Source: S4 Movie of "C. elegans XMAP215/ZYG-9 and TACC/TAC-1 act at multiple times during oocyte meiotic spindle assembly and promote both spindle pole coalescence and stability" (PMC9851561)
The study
The authors use fast-acting temperature-sensitive alleles, functional at 15°C and inactivated at 26°C, to switch these proteins off or on at chosen times during oocyte meiosis, and film the spindle, which forms without centrosomes.

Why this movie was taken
It shows meiosis I in one zyg-9(or1984ts) oocyte, filmed in utero in an immobilised whole worm and shifted from 15°C to 26°C at the stage the authors call multipolar. An orange sphere at top right indicates the upshift. GFP::TBB-2 (β-tubulin, teal) marks microtubules; mCherry::H2B (histone, magenta) marks chromosomes. Single panel, spinning disk confocal, 3D Imaris view of 20 µm stacks with 1 µm spacing, one stack every 10 s, played at 10 frames per second. No clock is printed. Scale bar 1 µm. Other magenta objects also enter the field; the paper does not name them.

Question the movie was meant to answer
How do the microtubules and chromosomes behave before and after the temperature upshift?

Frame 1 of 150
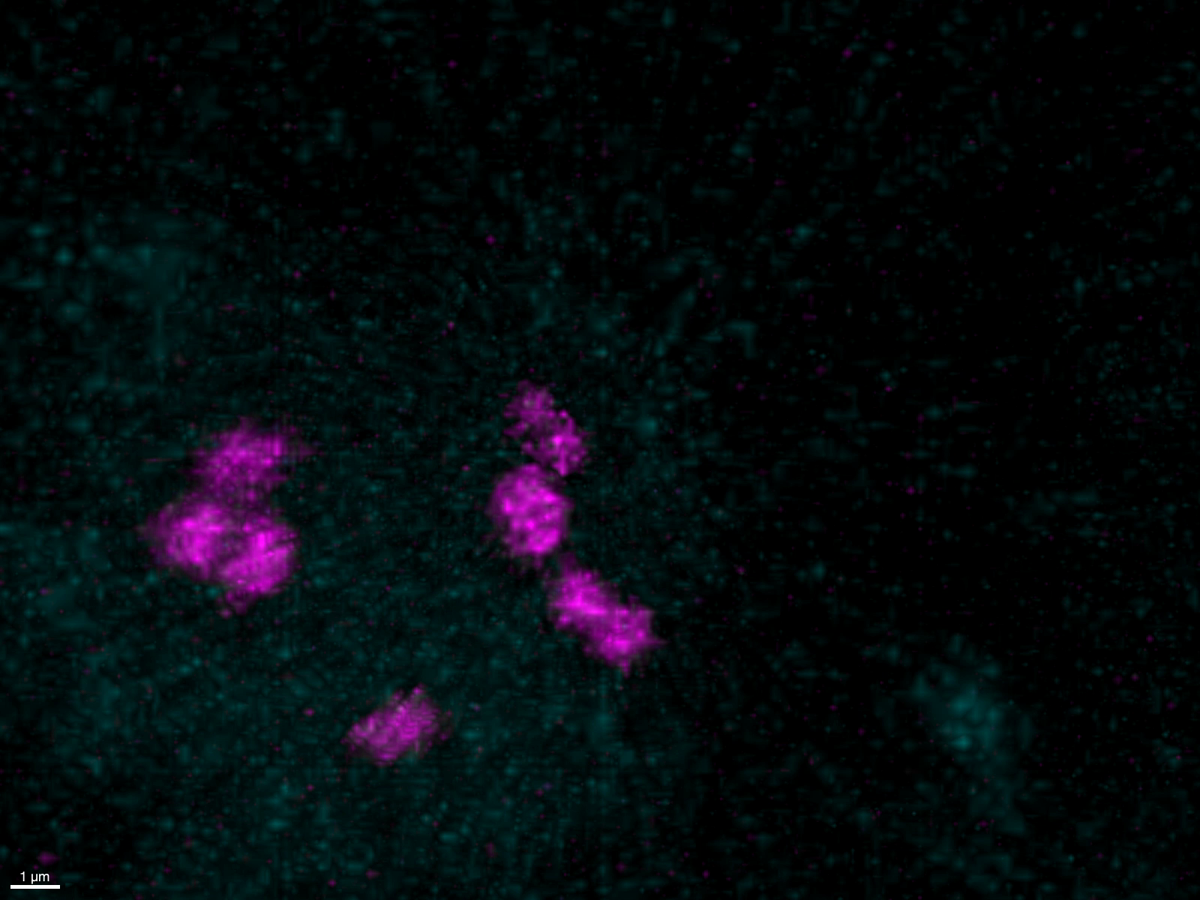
Six bivalents, each a pair of homologous chromosomes held together by a crossover, must be captured here by a spindle that the oocyte builds without centrosomes. In other work on *C. elegans* oocytes, microtubules first form a cage-like network near the nuclear envelope as it breaks down. They then gather into several small poles (the multipolar stage), and these merge into two before the homologs separate. XMAP215 proteins such as ZYG-9, which works with TAC-1, are best known for promoting microtubule growth, yet in these oocytes ZYG-9 knockdown raises microtubule levels and lets poles fuse and then break apart (PMC7328010). The upshift will inactivate ZYG-9 once poles have begun forming, testing whether it is still needed to bring them together.

No upshift marker is present, so ZYG-9 should still be functional at 15°C. The oocyte has not yet assembled a recognisable spindle: GFP::TBB-2 is a faint, grainy haze with no bundles or poles around the chromosomes, suggesting mostly unpolymerised tubulin or microtubules too sparse to resolve. The H2B-marked chromosomes are condensed and scattered over about 10 µm, some two-lobed as expected of bivalents, with no common alignment. Touching masses make an exact count unsafe. This fits a stage around nuclear envelope breakdown, though the envelope is unlabelled and tubulin shows no clear nuclear boundary.

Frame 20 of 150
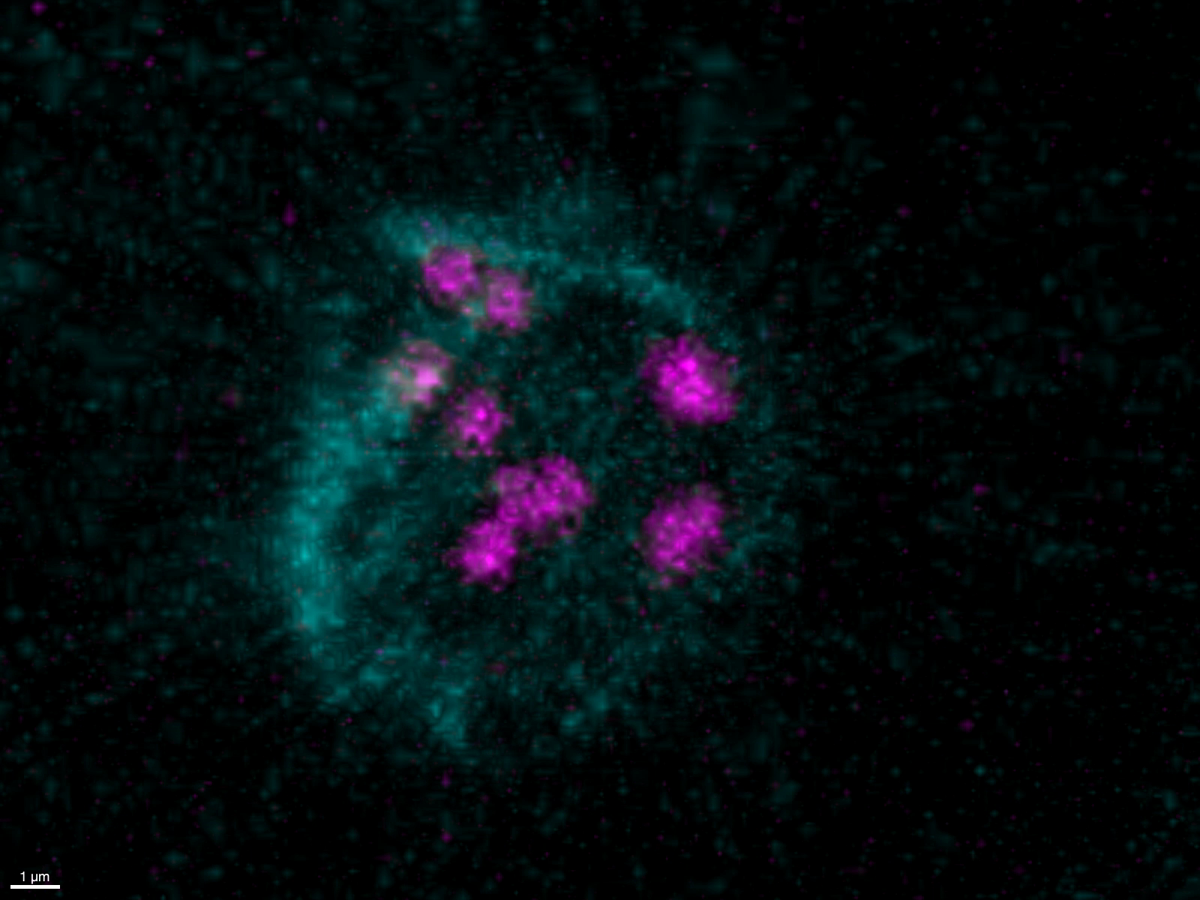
The oocyte is now polymerising tubulin into the cage-like network that precedes poles, with ZYG-9 presumably still active because no upshift marker has appeared. Over about 3 minutes, microtubules labelled by GFP::TBB-2 first form a faint curved band beside the chromosomes, then a sharp arc, and finally a broader, incomplete shell about 10 µm across. It is densest on one side, perhaps because assembly starts unevenly, although depth in the tissue could also dim the far side.

The shell's curvature probably follows the former nuclear boundary, supporting the earlier staging near envelope breakdown. Microtubules build up at this edge rather than around each bivalent, so chromatin does not appear to be the main site of assembly here. Bivalents remain scattered inside without alignment, some touching the shell. Their changing arrangement may partly reflect nuclear rotation or worm movement, so it is not evidence of spindle pulling. The thicker patches are not yet distinct poles.

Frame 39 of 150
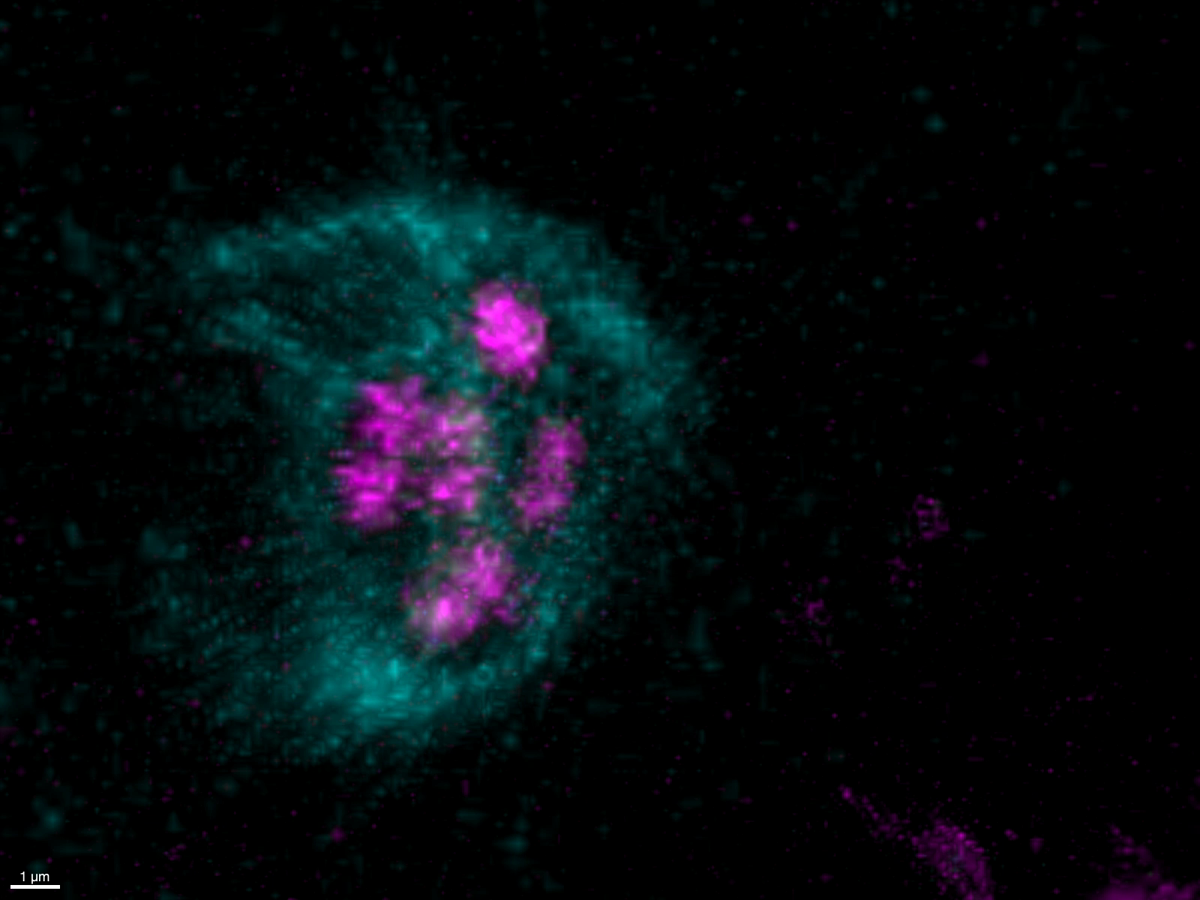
The oocyte is turning its peripheral cage into an early multipolar spindle, still presumably with working ZYG-9 because no upshift marker has appeared. Over about 3 minutes, the smooth microtubule shell becomes angular, with GFP::TBB-2 concentrating at some corners, and microtubules increasingly occupy the space between the bivalents. It now has dense, broad regions on opposite sides of the chromosomes and frayed extensions at one edge. Motors and crosslinkers are probably bundling microtubules into immature poles. The dense regions shift between time points, so they are not yet two stable poles, and a turning spindle could also change which ones are seen.

The bivalents sit closer together across one axis, several clearly two-lobed, but they share no alignment. Microtubules reaching among them may be gathering them, although rotation could also shorten their apparent spread. Large H2B-marked bodies pass close by midway; they could be nuclei of neighbouring cells brushed past during ovulation, which would also help explain the spindle's abrupt reorientation.

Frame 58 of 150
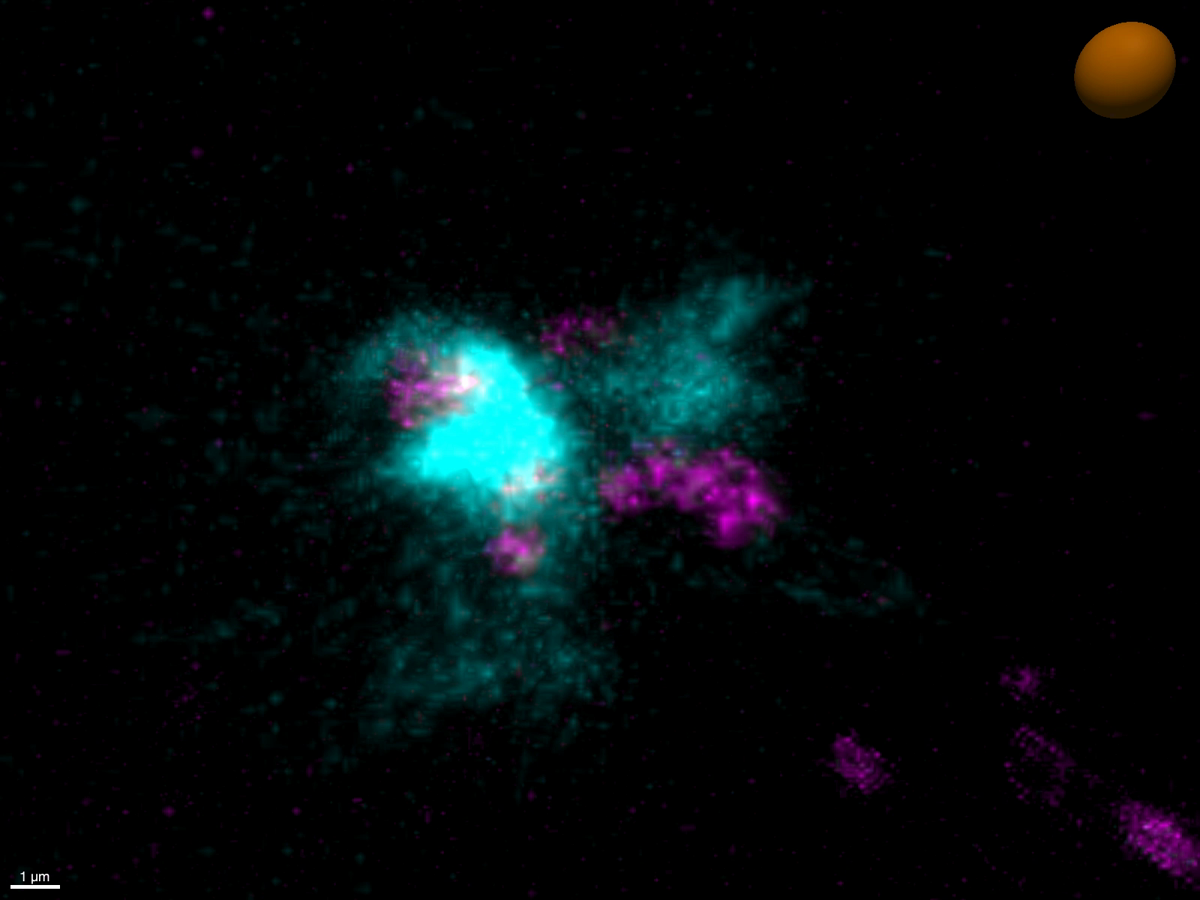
The oocyte is already drawing its cage inward when it is shifted to 26°C, about 30 seconds after the last note, and its microtubules then split into unequal masses. In those 30 seconds the array shrinks from about 12 to 9 µm long, and it reaches about 6 to 7 µm within 40 seconds of the upshift, as the bivalents pack closer together. Over the next two minutes GFP::TBB-2 brightens and becomes concentrated in one dense mass, while fainter, frayed masses spread away on two sides. The bivalents divide with them: some stay at the dense mass, and a cluster lies beside a fainter one, with no shared alignment.

Because the compaction starts before the upshift marker, ZYG-9 loss probably did not begin it; motors and crosslinkers may be pulling the cage inward as part of normal maturation, although turning of the array could exaggerate the shrinkage. The later separation is what loss of ZYG-9 might cause if poles can no longer be held together or merged. Several poles are normal at this stage, though, so only a continued failure to merge would point to ZYG-9. Overlap along the viewing direction may exaggerate the dense mass's sudden brightening.

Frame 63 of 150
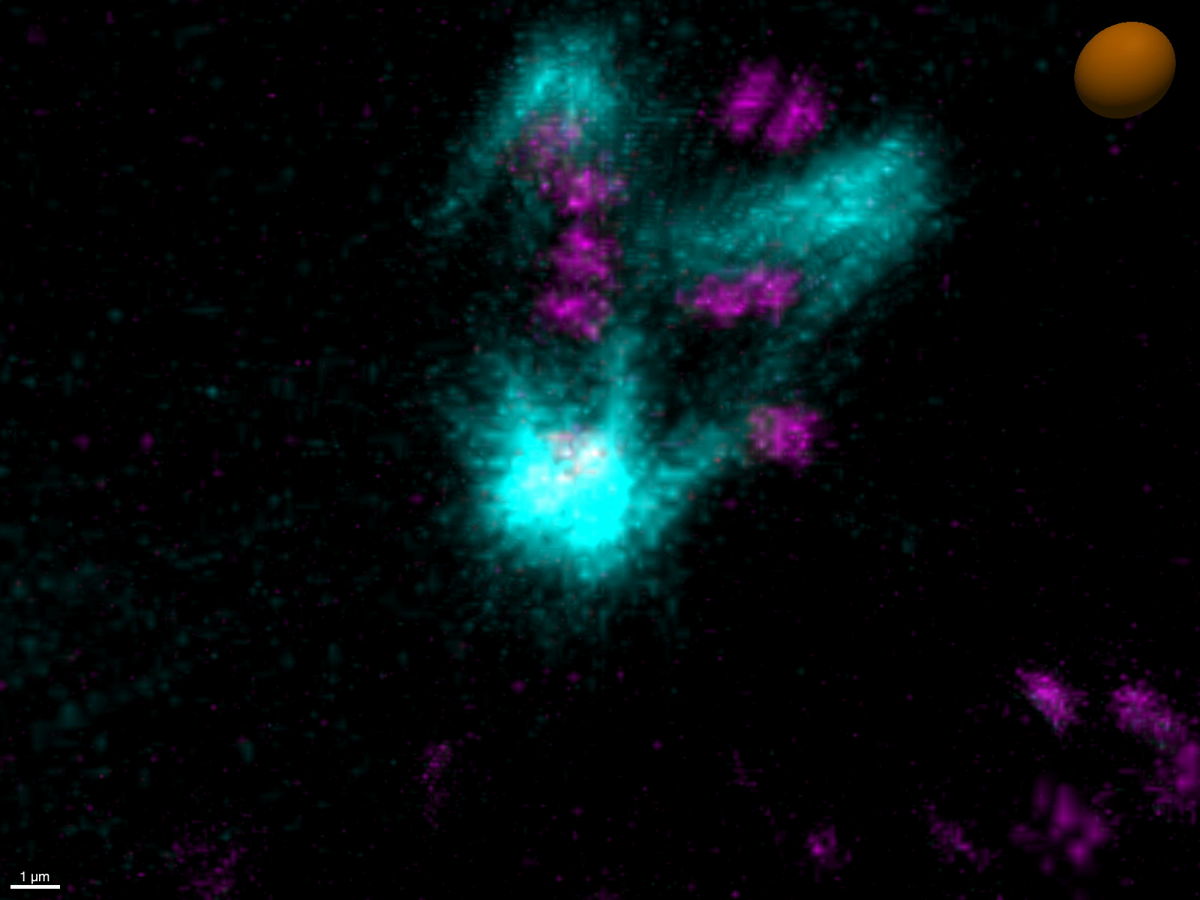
The spindle now resolves into three poles, with bivalents strung between them rather than along one axis. Over 50 seconds, a fainter microtubule mass separates from the dense one, while the existing side mass sharpens into a tapered bundle. The dense pole and side pole move from roughly 5 to 9 µm apart in this view. The frayed mass on the dense pole's far side disappears, drawn into that pole or turned out of view.

About six chromosome bodies can now be distinguished, as expected for the bivalents. Two lie end to end between the dense pole and the newly resolved pole, and another has its lobes spaced along the line between the two fainter poles, so homologs may be engaging different pole pairs. Sliding motors probably push the poles apart, although spindle rotation could produce much of this spread. The new separation supports overlap as part of the dense mass's earlier brightness. Three poles this soon after upshift still do not establish a ZYG-9 defect.

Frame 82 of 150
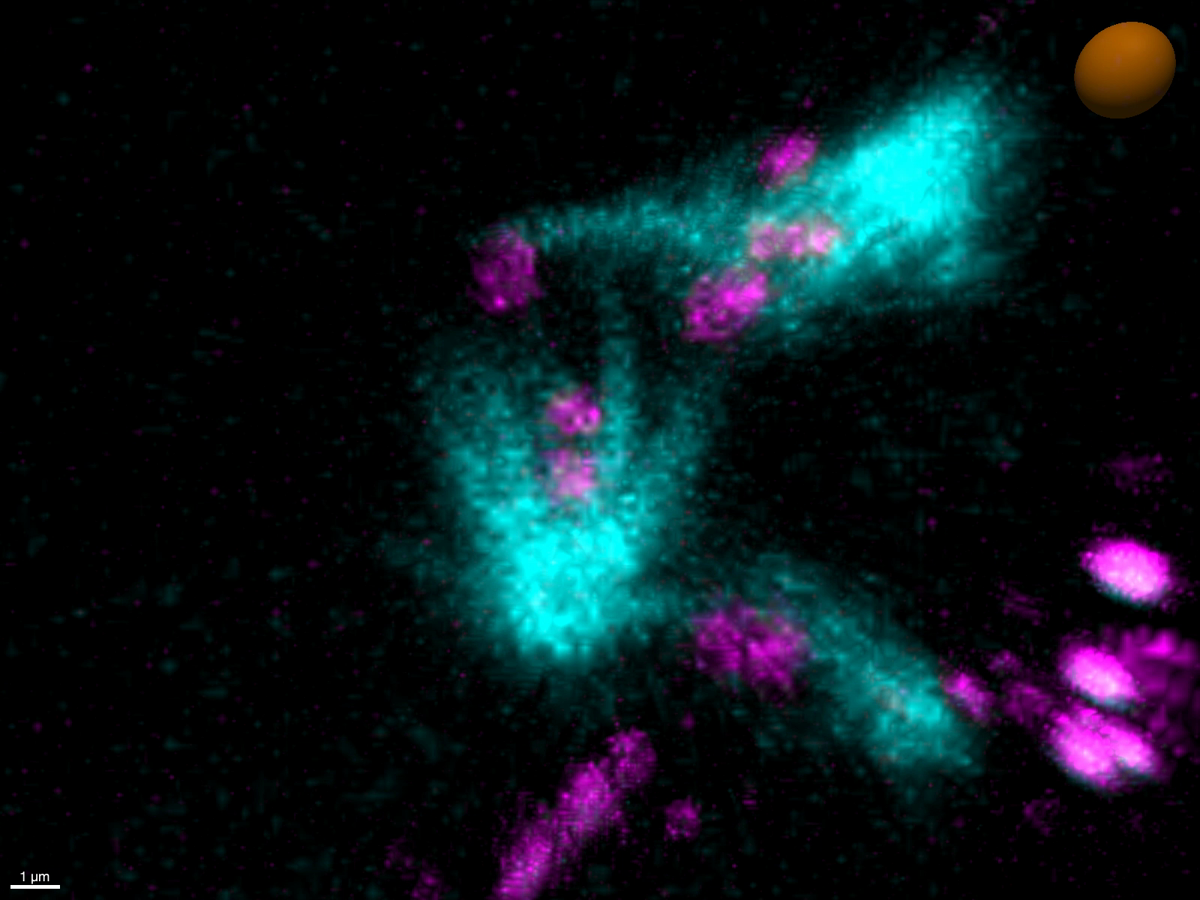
The oocyte is trading poles rather than reducing them to two. Over about 3 minutes, the third, faint pole draws toward the side pole and fades into a thin strand ending at an isolated bivalent. It may have been absorbed, since the side pole thickens and brightens. Meanwhile a new bundle becomes clear beyond another bivalent and strengthens into a separate small pole, with only a faint bridge to the original dense pole. The two main poles end about 11 µm apart.

The bivalents divide among these poles: three gather near the side pole, while one, near the dense pole, has its lobes aligned along that pole's axis. Microtubules can probably still orient homologs locally, but there is no shared plate.

Nearly 7 minutes after upshift, abundant polymer without stable bipolarity suggests that losing ZYG-9 impairs pole coalescence more than bulk microtubule assembly. In the study's control oocyte upshifted at the same stage, two opposing poles are clear within about 3 minutes, so the persistence of several poles here is unlikely to be heat or normal timing alone, although rotation could affect apparent spacing.

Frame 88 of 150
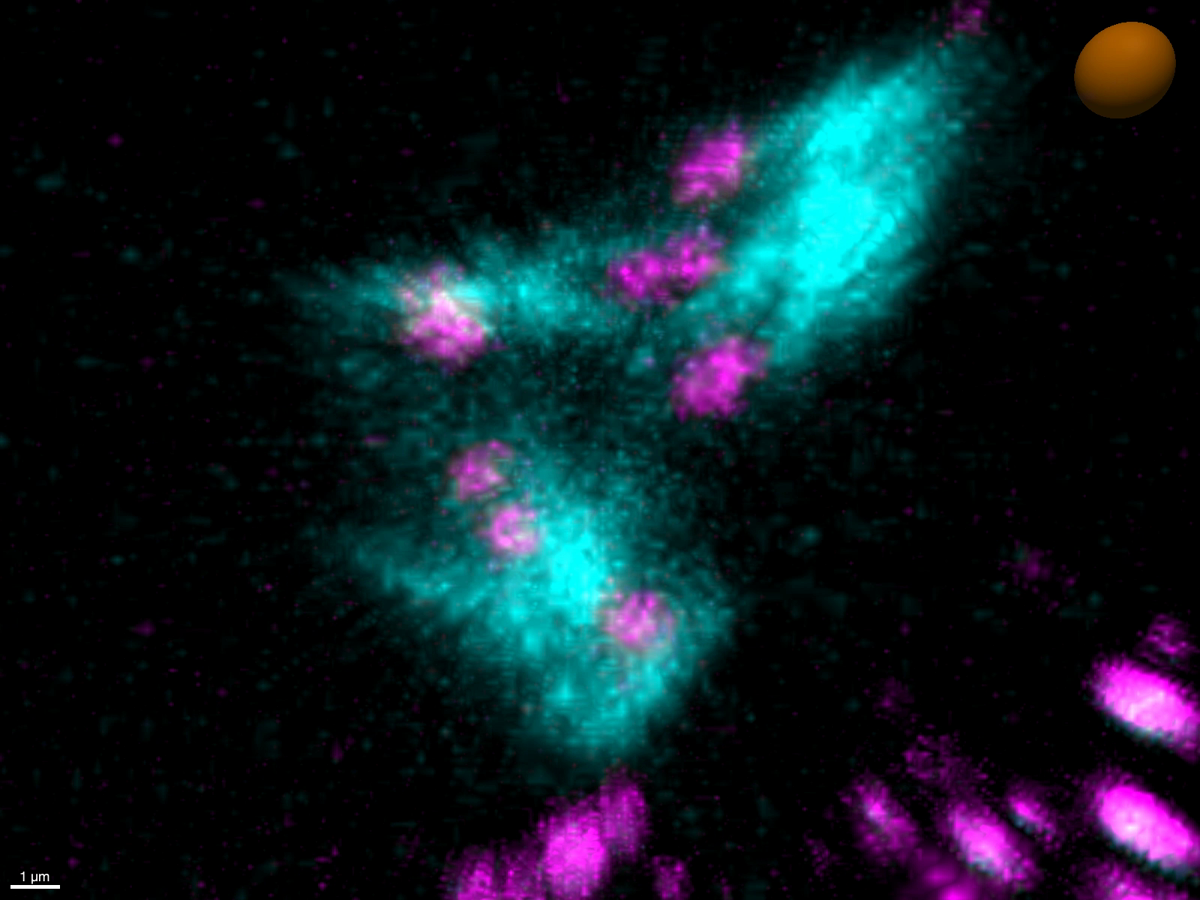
The oocyte can still draw neighbouring poles together after the upshift, but it keeps others apart. Over one minute, the small pole beyond one bivalent moves steadily toward the original dense pole, from about 7 to 3 µm away. The faint gap fills until that bivalent lies within one broad, uneven microtubule mass. Motors probably slide and crosslink microtubules from the two poles into one array, although rotation could align them in this view and mimic fusion.

At the same time, the thin strand to the isolated bivalent thickens and fans out beyond it, so the earlier third pole probably persisted in weakened form rather than being absorbed. Three bivalents remain spread along the inner face of the bright side pole, while the bivalent with separated lobes still points toward the dense pole.

Bivalents thus remain divided among at least three microtubule masses. If the fusion is real, reduced ZYG-9 activity leaves coalescence possible but unreliable, rather than blocking it outright.

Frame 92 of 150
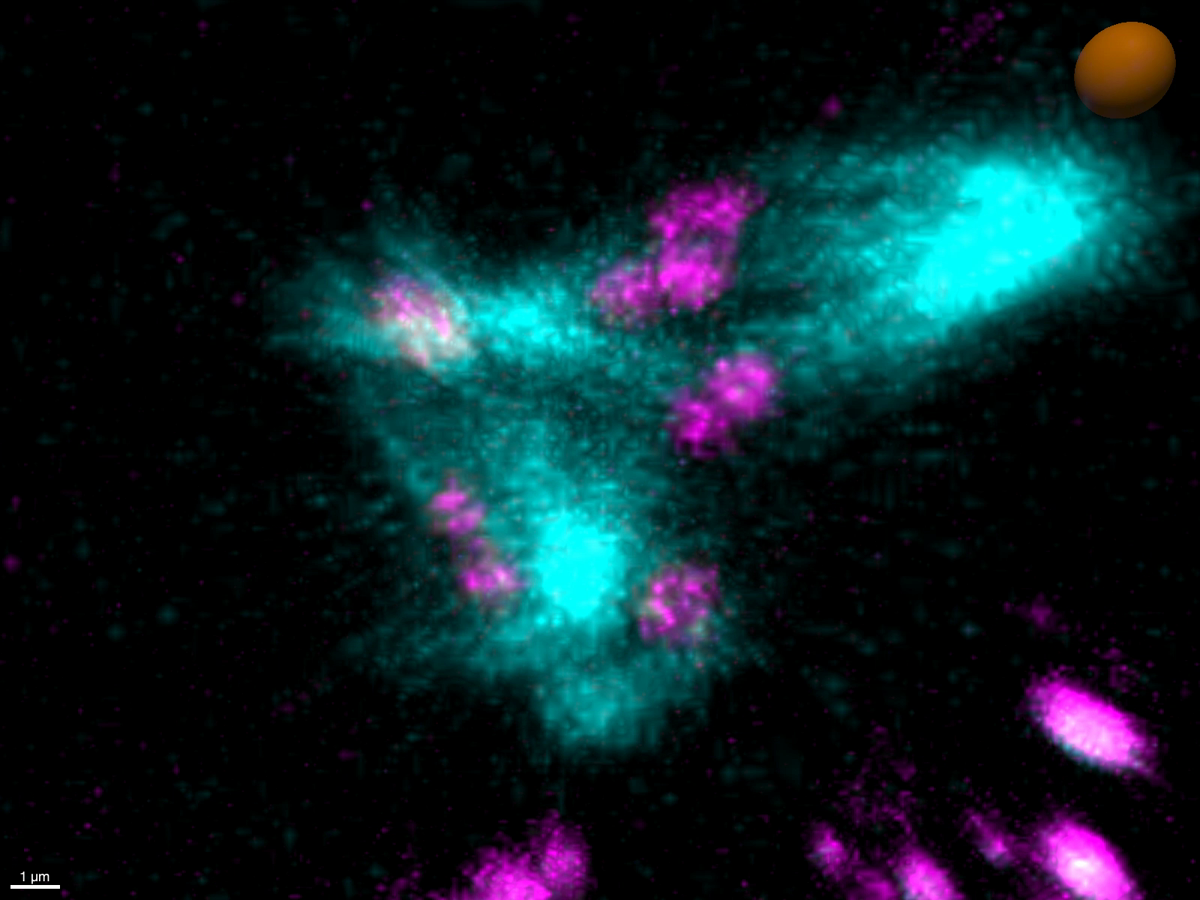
The oocyte is sharpening individual poles while the spindle as a whole stays three-cornered. Over 40 seconds, the side pole changes from a broad bundle flanking its three bivalents into a dense focus farther away, with fainter microtubules fanning back toward them. The gap between this focus and the bivalents roughly doubles, from about 3 to 6 µm, as the chromosomes largely hold their places. Minus-end motors and crosslinkers are probably gathering microtubule ends into the focus while sliding pushes it outward, although tilting of the pole could exaggerate the lengthening. One of these bivalents now shows two lobes pointing toward the pole, consistent with attachment along that axis.

The apparently merged mass also concentrates into a compact spot between its two bivalents, with a weaker tail beyond, so any fusion remains incomplete. The third arm persists around its isolated bivalent. Pole focusing therefore seems to continue after the upshift, while reduction to two poles still lags.

